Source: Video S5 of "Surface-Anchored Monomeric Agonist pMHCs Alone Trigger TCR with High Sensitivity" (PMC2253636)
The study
The authors build artificial antigen-presenting surfaces, either fluid lipid bilayers on glass or coated plastic, carrying chosen proteins. They place mouse CD4+ T cells on them to test what a surface must provide for the T cell receptor to be triggered by peptide-MHC.

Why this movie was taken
It is part of the characterisation of a biotin-streptavidin bilayer meant to have controllable adhesion. The bilayer is POPC with 5 mol% DOPE-biotin, here carrying ICAM-1 as two-ICAM-1 streptavidin complexes; a companion movie shows the bilayer without ICAM-1. The bilayer is tilted at a very small angle, so cells that are not held move slowly under gravity. The buffer contains 0.25 mM Ca2+ and 0.25 mM Mn2+ to activate the integrin LFA-1. Single panel, DIC bright field, grey, no fluorescent marker. One frame every 5 s, played at 50 times real time; no clock or scale bar is visible. The caption says only "T cells", without naming the mouse line.

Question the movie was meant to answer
How do T cells behave on a slightly tilted bilayer carrying ICAM-1, and do they move, stay in place or change shape over time?

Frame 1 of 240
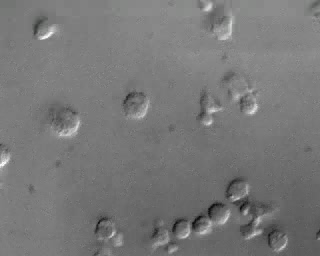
The T cells here have settled on a supported lipid bilayer that presents ICAM-1, the ligand for their integrin LFA-1. Streptavidin anchors ICAM-1 in pairs to biotinylated lipids, so in a fluid bilayer each complex should be able to drift sideways. From other work, LFA-1 on a resting lymphocyte is mostly bent and binds weakly; signals through the TCR or chemokine receptors normally extend it, and talin links it to actin. Here Mn2+ favours the high-affinity form directly, so adhesion need not wait for antigen, and no peptide-MHC is listed. The slight tilt is the test: unheld cells should all creep downslope, while bound cells should resist or crawl in their own directions.

The population is already mixed. Several cells are smooth and round, including a row of near neighbours, as expected of cells resting on the surface with little spreading. A few are irregular: one has a pointed extension, and near the row lies a flattened, drawn-out shape that could be a spread, polarised cell or a damaged one. The smallest bodies are probably fragments or dying cells. Roundness does not rule out LFA-1 binding, and a single frame cannot show which cells are held, sliding or migrating.

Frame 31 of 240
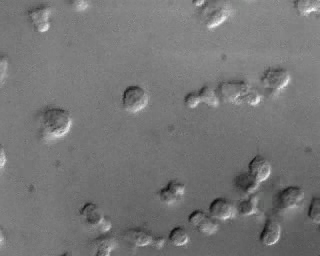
The T cells are holding onto the bilayer and remodelling themselves rather than sliding down it. Over these 75 s cells go separate ways: the cell above the row moves a little over one diameter up and away from it, others shift less in differing directions, and the central cell stays almost in place while it becomes oval, then rounds again. The largest round cell of the row moves less than a quarter of a diameter. A common downslope drift is not apparent, which fits Mn2+-activated LFA-1 gripping ICAM-1. Changes of shape imply actin-driven protrusion and contraction, though actin is not labelled.

One formerly round cell in the row lengthens and becomes two-lobed, and the paired bodies near the centre swing around and join a chain with their neighbours. The drawn-out shape beside the row keeps reshaping, making a living, polarised cell more likely than a damaged one. Cells are also still landing: one sharpens into focus beside the chain, and a blurred body above the row becomes a lobed cell, so contact times differ.

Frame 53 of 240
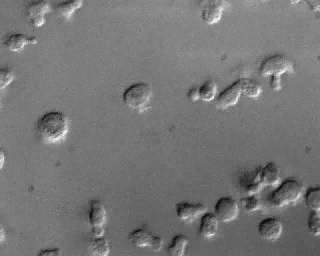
The T cells are still held by the bilayer, and more of them now polarise, with little net travel. Over these 55 s the round cells of the row shift only a fraction of a diameter and there is no shared downslope drift. The cell at the far end of the upper chain broadens on one side and draws the other into a narrow stalk, a mushroom outline that suggests a lamellipodium and uropod. The lone central cell turns oval and puts out a small ruffled process. The lobed cell just above the lower row becomes triangular, then elongated, as it moves about one diameter to the row.

Other cells reverse: the two-lobed row member becomes a single oval, and an elongated neighbour rounds up. Actin and myosin probably protrude and retract each cell independently. Such reshaping need not depend on LFA-1: on the companion bilayer without ICAM-1, cells also put out arms and ruffles while they slide. What ICAM-1 should add is the grip. A cell with a thin process also enters from the edge, then slows, perhaps because it was initially loosely attached.

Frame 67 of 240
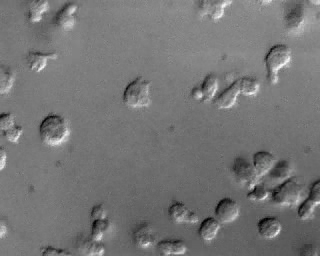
The T cells stay anchored while they reshape, and more cells settle among them. Over these 35 s the mushroom-shaped cell keeps its narrow stalk almost in place while its broad front gathers into a rounded body, leaving a tadpole outline. Most of that change falls within about 15 s, so the front probably lost its lamellipodial spread while the uropod-like tail stayed attached. The lone central cell draws its ruffled process back against its body and becomes angular, again without travelling.

The cell with the thin process moves about one diameter inward. The large round cell near it barely shifts, which favours individual crawling or weaker attachment over common sliding.

Above the lower row, blurred bodies gather around a newly rounded cell. They are probably cells landing from suspension or resting on neighbours, still out of focus because they lie above the bilayer. Cell-cell contacts, as well as ICAM-1 on the bilayer, may be holding that cluster.

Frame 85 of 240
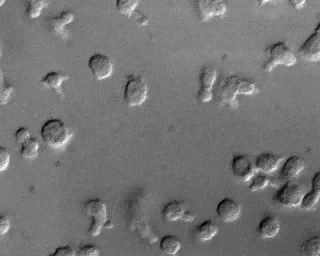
The T cells show two strengths of attachment over these 45 s. A new cell sinks onto the bilayer within about 10–15 s, stays round, then moves about one diameter, developing only a small point at its lower edge. The cell with the thin process, the small pair near the large round cell and a newcomer on the opposite side advance in roughly the same direction, while the largest round cell of the lower row and most established cells stay put. That shared heading hints at downslope creep of loosely held cells, so my earlier preference for individual crawling is less secure; active crawling may still contribute.

Firmly held cells put their activity into shape. The elongated chain member loses relief and spreads into a thin, ruffled sheet, probably by actin-driven protrusion. The tadpole cell becomes lobed near its old position, and a two-lobed cell in the lower row rounds up. The blurred bodies in the cluster sharpen, supporting settlement onto the bilayer.

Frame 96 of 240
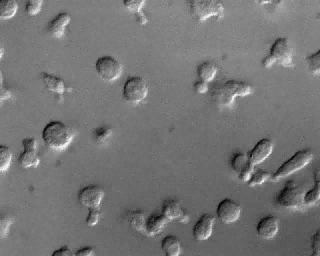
The T cells of the large cluster above the lower row polarise together, putting active force against the bilayer or their neighbours. Over these 25 s, two neighbours that were compact reach outward, away from the cluster: one first puts out a fine point, then becomes an oval, while the other stretches into a club. Their broad ends advance as their narrow ends stay near the cluster, probably with actin protruding the front and a uropod-like rear held by ICAM-1 or by adjacent cells. Their heading differs from the creep I suspected earlier, so gravity does not easily explain it.

Elsewhere, the two-lobed chain cell and the tailed cell beyond the end of the lower row gather into rounded bodies with narrow-necked lobes, suggesting cortical contraction with the rear still attached. The lone central cell loses its ruffle without travelling. The recently landed round cell near it still advances slightly, consistent with weaker attachment. Blurred bodies settle beside the lower row and the large round cell, so contact ages remain mixed.

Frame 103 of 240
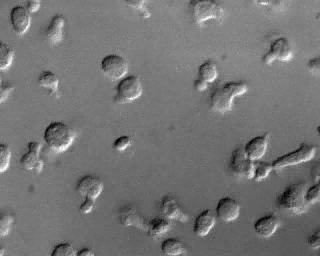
The T cells keep pulling in and extending processes on a grip that mostly holds. Over these 20 s the irregular cell above the large round cell loses its side processes and gathers into a compact body with one short tail, with little net travel. Probably actomyosin contraction withdraws its protrusions while the tail stays attached. In the large cluster, the oval cell shortens into a round body with a fine spike, so its outward extension has not become sustained migration; its club-shaped neighbour stays stretched, its outer end now ragged.

The two neighbouring round cells approach from opposite sides until they nearly touch, and the lower one, the lone central cell of earlier, spreads a small flap at its base. Opposite headings cannot both come from gravity, so at least one is probably crawling.

A small body settles into focus and shifts nearly one cell diameter, and cells entering from the edge behind it move broadly the same way. That keeps downslope creep of weakly held cells plausible.

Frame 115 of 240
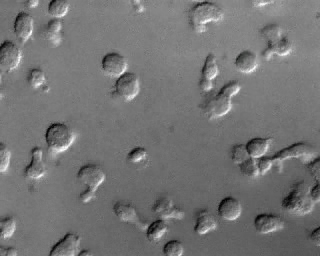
The T cells continue to reshape on a firm grip while less attached bodies creep past. Over these 30 s the small body beyond the large round cell glides steadily for a little more than its own length without polarising, in roughly the direction of the cells entering from the edge, as expected of weak attachment on a slope. The tailed cell above the large round cell moves the opposite way by almost half a diameter, its tail narrowing to a bead behind it. Gravity cannot explain both, so this cell is probably crawling, with actomyosin drawing in its rear.

The irregular cell beside the large round one gathers its lobes into a smooth pin shape, and a two-lobed cell farther over draws out a pointed end; both stay put. The club-shaped cell thins and spreads raggedly at its outer end, while the lower cell of the round pair pulls its flap back to a frayed remnant.

A new cell sinks into focus within about 15 s and is still round, so landing does not produce immediate spreading.

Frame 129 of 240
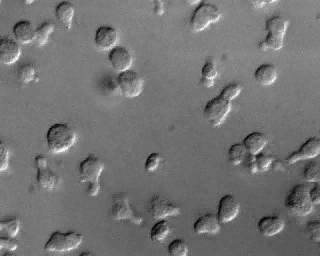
The club-shaped T cell of the large cluster breaks its rear attachment. Over these 35 s its narrow stalk thins to a strand, then comes free within about 15 s, and the freed tip draws back by most of a diameter, leaving a gap. Actomyosin tension probably peeled the last LFA-1–ICAM-1 or cell-cell contacts. Its front reaches beyond the field, so retraction of the rear is clear but net migration of the whole cell is not.

Other cells keep their place and exchange spreading for contraction. The two-lobed cell beside the old upper chain draws in its ragged sheet and thickens, while the pin-shaped cell near the large round one and a cell in the lower row flatten and lose relief, probably through actin-driven spreading.

The newly landed round cell beyond the upper chain and the small central one travel in a similar direction without extending a clear front, supporting downslope creep by weakly held cells. A new round cell sinks beside the close pair, and another remains blurred above the bilayer.

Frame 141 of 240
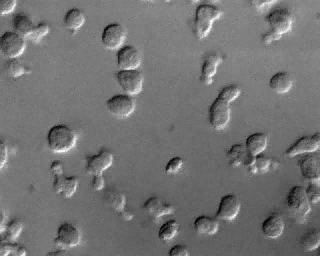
The T cell that was blurred beside the close pair (now part of a chain) lands within about 15 s, stays round briefly, then turns oval with a small point by 30 s, so the delay between landing and shape change can be short. Mn2+-activated LFA-1 might permit this, but T cells also reshape on the companion bilayer without ICAM-1, so the cell's own activity may suffice. The chain cell above it flattens against its neighbour, suggesting cell-cell contact also helps hold the group.

Weakly held cells keep creeping: the small central cell moves just over its own length, nearly one diameter of a round cell, and the round cell beyond the upper chain and the upper two cells of the new chain shift less in similar directions, while the largest round cell of the lower row stays put.

Firmly held cells mostly contract. The elongated cell beyond the end of the lower row gathers into a round body, and the two flattened lower-row cells regain relief, so their spreading was transient, probably reversed by actomyosin tension. The club-shaped cell thickens but keeps its freed tip nearly in place, so losing its rear attachment does not lead to travel here.

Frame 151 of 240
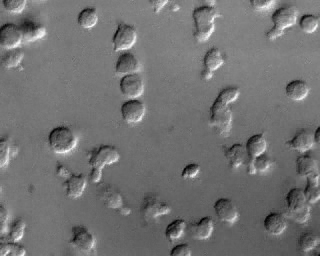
The T cells in the chain are slipping on grips that hold only in part. Over these 25 s the recently landed bottom cell shifts about half a diameter in the creep direction; its point trails on the opposite side, then disappears as it rounds up. That point was therefore more likely a lingering attachment under tension than a leading protrusion. The top cell moves the same way and draws out corners on its trailing side, while a gap opens to the cell below, so contact with neighbours does not hold the whole chain.

The small central cell and the round cells nearest the edge and beyond the upper chain also creep that way, while the large round cell barely moves. Another cell lands beyond the upper chain within about 10 s and stays round.

Elsewhere, shape changes continue: the two-lobed cell spreads its lower lobe into a ragged sheet, probably by actin-driven protrusion, while the club-shaped cell gathers into a compact body with a fine spike.

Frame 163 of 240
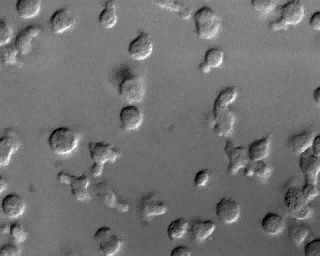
One chain T cell loses its place on the bilayer over these 30 s: the second from the top blurs within about 10 s and stays partly over the cell below. It has probably been lifted out of the focal plane, perhaps held by cell-cell contact after its few LFA-1–ICAM-1 bonds failed. That leaves a part for neighbours in holding the group.

The top chain cell moves most of a diameter downslope, its corners merging into one point. The round cell above it creeps almost a diameter and becomes pear-shaped, with a narrow neck. Both the point and the neck lie across the direction of travel and move along with their cells, so they are more likely the cells' own protrusions or uropods than anchored tethers dragging behind. A sliding cell can thus polarise without being held. The small central cell and the round cell beyond the upper chain also creep, but the bottom chain cell nearly stops, so grip can catch again.

Firmly held cells keep remodelling: the one beside the large round cell links to a small neighbouring body by an arm, and the two-lobed cell spreads raggedly. Another cell lands near the edge within about 15 s, round.

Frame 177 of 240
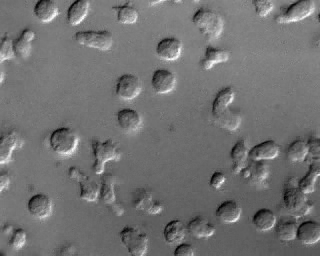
The loosened chain T cell regains the bilayer. The blurred body passes over the cell below within about 15 s, comes down on its downslope side and sharpens, round and then creeping slightly. It can be followed from one capture to the next except where it overlaps its neighbour, so it is very probably the cell that lifted off, and neighbour contact held it only briefly. The cell beneath and the bottom chain cell barely move, so their LFA-1–ICAM-1 grip probably holds.

The top chain cell creeps just over a diameter and rounds up as its point vanishes. The pear-shaped cell's neck shortens, and a thin strand now points back from its side like a crossbar. The strand's tip stays almost still for about 10 s while the body moves on, so this one could be a residual tether under tension. Round cells nearer the edge and at the centre also creep.

One cell lands near the edge already elongated, so polarity need not start with ICAM-1 contact. Firmly held cells keep remodelling: the tailed cell extends a blunt arm opposite its tail, and a triangular cell in the large cluster becomes oblong, probably through actin and myosin.

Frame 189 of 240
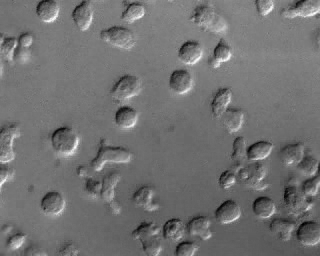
Two neighbouring T cells, both holding their place in the old chain, reshape in opposite ways over these 30 s. The upper one turns from round to oval, first growing a ragged edge away from the creep direction, then a thin flap toward its neighbour. The lower one draws in its fringe within about 15 s and becomes smooth and round. Both share the same ICAM-1 surface, so each cell's own balance of actin protrusion and contraction probably decides its shape. Spreading is compatible with firm grip but does not prove it.

Beside them, the top chain cell and the regained cell creep most of a diameter and stay round. The small central cell nears the edge of the large cluster and slows. The elongated newcomer moves a similar distance to the round pair but flattens, broad in front with a narrow rear, so crawling may add to its creep.

The tailed cell withdraws its blunt arm, while the cell beside the large round one extends a long, smooth arm from an anchored base. The pear-shaped cell's strand shortens to a corner, probably recoiling or retracting into its cell.

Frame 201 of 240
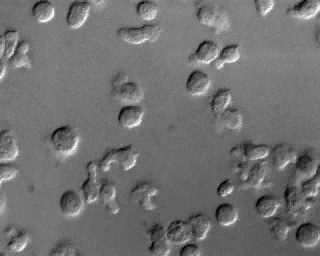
The upper of the two old-chain T cells partly loses its hold on the bilayer. Over these 30 s its body blurs, becomes rounder and shifts slightly, leaving a small, faint lobe on its trailing side. It is probably rising out of focus while this remnant stays attached, although a second body settling beside it could look similar. A spread cell can evidently still detach. Its lower neighbour stays in focus, becoming only slightly angular.

The two round cells beside them and one beyond the end of the lower row creep about two-thirds of a diameter in the same direction. The upper of the pair draws out a small trailing flap whose tip stays put as the body slows, probably residual LFA-1–ICAM-1 contacts dragging on a sliding body. The small central cell comes to rest against the large cluster, caught by neighbours or by the bilayer beneath.

Beside the large round cell, the long arm bends and its far end swells into a lobed body with a narrow bridge behind, suggesting actomyosin-driven transfer of contents forward. The elongated newcomer curves into a crescent while advancing, supporting crawling as well as creep.

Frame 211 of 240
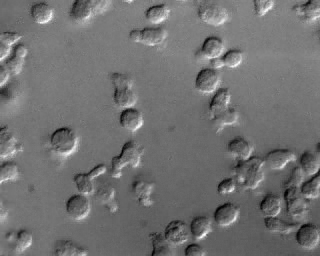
The old-chain T cell that had partly lifted recovers its hold on the bilayer. Over these 25 s its body shifts slightly back toward the small trailing lobe, sharpens and merges with it into one ragged-topped cell. That favours an attached remnant over a second settling body, with contraction probably hauling the cell back along its remaining contacts. Its lower neighbour rounds up in place.

The round cells beside them slow: each moves only about a third of a diameter, and the one with the trailing flap turns aside from the usual direction as it meets a small tailed cell, so attachment or neighbours may be catching them. The round cell beyond the end of the lower row still creeps. The elongated newcomer goes the usual way but straightens, gathering its bulk in front and leaving a necked knob at the rear, as expected if actomyosin squeezes a uropod-like tail.

Below the large round cell, the cell with the upright arm swings that arm toward its neighbour, end to end with the neighbour's arm. The two then separate as the neighbour pulls its own arm into a short leg, so any adhesion between them was brief.

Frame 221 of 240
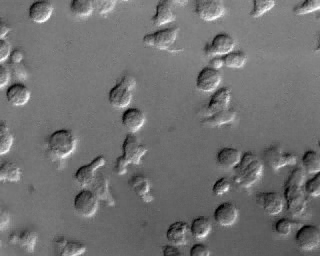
The T cells still divide between slow sliding and active reshaping on a firm grip. Over these 25 s, a round cell beside the large cluster separates from its lobed neighbour and travels about two-thirds of a diameter, largely against the usual creep. Gravity cannot explain that, so it probably crawls or is pulled, despite showing no clear front. Below it, a flat, elongated cell gathers within about 15 s into a small round body with a thin strand toward the large cell beside it, as expected if actomyosin contracts while one contact holds.

The recovered old-chain cell draws in its ragged top and becomes two-lobed without sliding downslope, supporting renewed grip. The lower of the two round cells that had been sliding past it now stops, so weakly held cells can be caught later. The armed cell's neighbour below flattens into a wide sheet with a pointed leg, probably through actin-driven spreading. The elongated newcomer keeps its rear knob while extending a thin process ahead.

At the upslope edge, a blurred cell lands within about 10 s, then creeps a quarter-diameter, still round; landing alone does not secure strong LFA-1 adhesion.

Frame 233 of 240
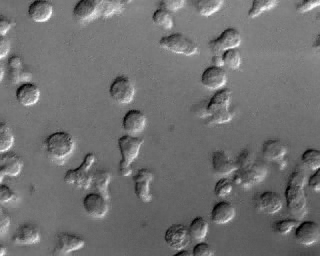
The elongated newcomer gathers itself up and advances, while anchored T cells trade spreading for contraction. Over these 30 s its rear knob merges into the body and its thin process is taken in as it passes through a triangle to an oval. Both ends move about two-thirds of a diameter, roughly one and a half times as far as the round cells creeping at the upslope edge and below the armed cell, so crawling probably adds to gravity, with actomyosin drawing in the rear.

The recovered old-chain cell absorbs its second lobe within about 15 s and rounds up in place, so rounding need not mean release of LFA-1. The armed cell instead flattens into a ragged edge while its arm thins behind a knobbed tip. In the large cluster, the round cell that moved against the creep turns angular and loses its sharp outline, and its lobed neighbour blurs too. They may be spreading, but loss of focus fits rising off the bilayer just as well. The cell I saw contract around a thin strand flattens again.

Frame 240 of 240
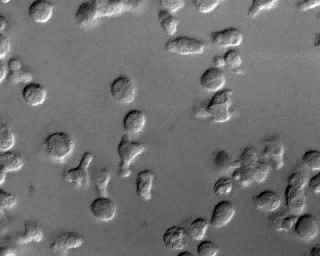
At the movie's end, T cells still show both behaviours: weakly held cells creep together, and gripping cells reshape in place. Over these 15 s the round cells at the upslope edge and below the armed cell each move about a quarter to a third of a diameter in the usual direction. The latter slides past its neighbour's leg, which stays put, so contact with that cell does not hold it. The elongated newcomer lengthens but now travels no faster than they do, so its extra crawling was brief.

In the large cluster, the angular cell gathers into a small, blurred round body joined to its neighbours by a thin strand, so it is probably contracting and lifting partly off the bilayer. A round cell below becomes a pointed oval within about 10–15 s. Both old-chain cells stay round and nearly still, so roundness alone does not reveal weak LFA-1 grip. ICAM-1 with Mn2+ thus supports adhesion here, with little sustained migration; the repeated shape change is probably the cells' own, since it also occurs on the companion bilayer without ICAM-1.

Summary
The T cells rest on a bilayer carrying ICAM-1, the ligand for LFA-1, which Mn2+ pushes toward its high-affinity form. Adhesion here resists a weak downslope pull, while the cells' own activity, probably actin protrusion and myosin contraction, reshapes them. Each capture is shown twice, so the 240 frames hold 120 captures, about 10 min at 5 s each. Cells kept landing, so contact ages stayed mixed. In the first 3 min most cells held their place and changed shape independently, several drawing out narrow tails. From about 3–3.5 min a second group became clear: mostly round cells creeping in a shared direction past held neighbours. At about 4 min two cells in the large cluster stretched outward; one broke its rear attachment by about 5.4 min without clear travel afterwards. From about 6 to 9 min some sliding cells drew out points, necks and strands, a lifted cell passed over its neighbour and landed again, a partly lifted cell recovered its place, and several sliders came to rest. At the end both behaviours persisted, and many shape changes had reversed.

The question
The T cells do all three: many stay in place, many of these repeatedly change shape, and a minority move. The clearest held cell is the largest round cell of the lower row, which stays within half a diameter of its start throughout; the large round cell apart from the row wanders about one diameter in all. Reshaping is clear in frames 96, 129, 201 and 240. Shared creep shows in frames 85–240, for example the small central cell between 96 and 141. Motion against the creep (frames 103, 115, 221) implies some active movement, and T cells on ICAM-1 can migrate upstream against flow in other work (PMC10651737), but sustained migration is rare here. The companion movie without ICAM-1 supports ICAM-1 as the cause of the holding: there essentially every cell slides in one direction, about one diameter every 30–45 s, against a median here of about one per 4–5 min. The fastest creepers here move as fast as those control cells, so they are probably almost unheld. Cells without ICAM-1 still ruffle, stretch and lobe at much the same pace, so ICAM-1 accounts for the holding, not the shape change. The slope is inferred from the creep in each movie, and its direction differs between them, so the tilts may not match exactly. The fixed dark specks recur at identical positions in both movies, so they belong to the optics and do not mark the surface.

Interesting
1. Neighbouring cells on the same surface differ in grip, and roundness does not predict it: round cells of the lower row and old chain hold while similar round cells slide. LFA-1 amount or activation may vary between cells. The difference is clear, the cause a guess. Test: stain for active LFA-1 and image contacts by interference reflection while tracking each cell, with and without LFA-1 blockade.

2. A few sliding cells trail a point, strand or flap whose tip seems briefly fixed (frames 145–151, 173–177, 197–205), and one partly lifted cell rejoins its remnant (201–211). Small contacts may act as tethers that slow or recapture cells. Other points and necks (frames 155–171) lie across the direction of travel and move with the cell, so they are not tethers. Tentative. Test: label membrane, LFA-1 and ICAM-1, and inhibit myosin.

3. Cells polarise and stretch with or without ICAM-1, yet those held here seldom travel far. Protrusion may be poorly coupled to the bilayer, a fluid ligand may slip under traction, or Mn2+ may keep LFA-1 from releasing at the rear. Speculative. Test: compare fluid with immobile ICAM-1, check bilayer mobility by photobleaching, and replace Mn2+ with Mg2+ plus chemokine.

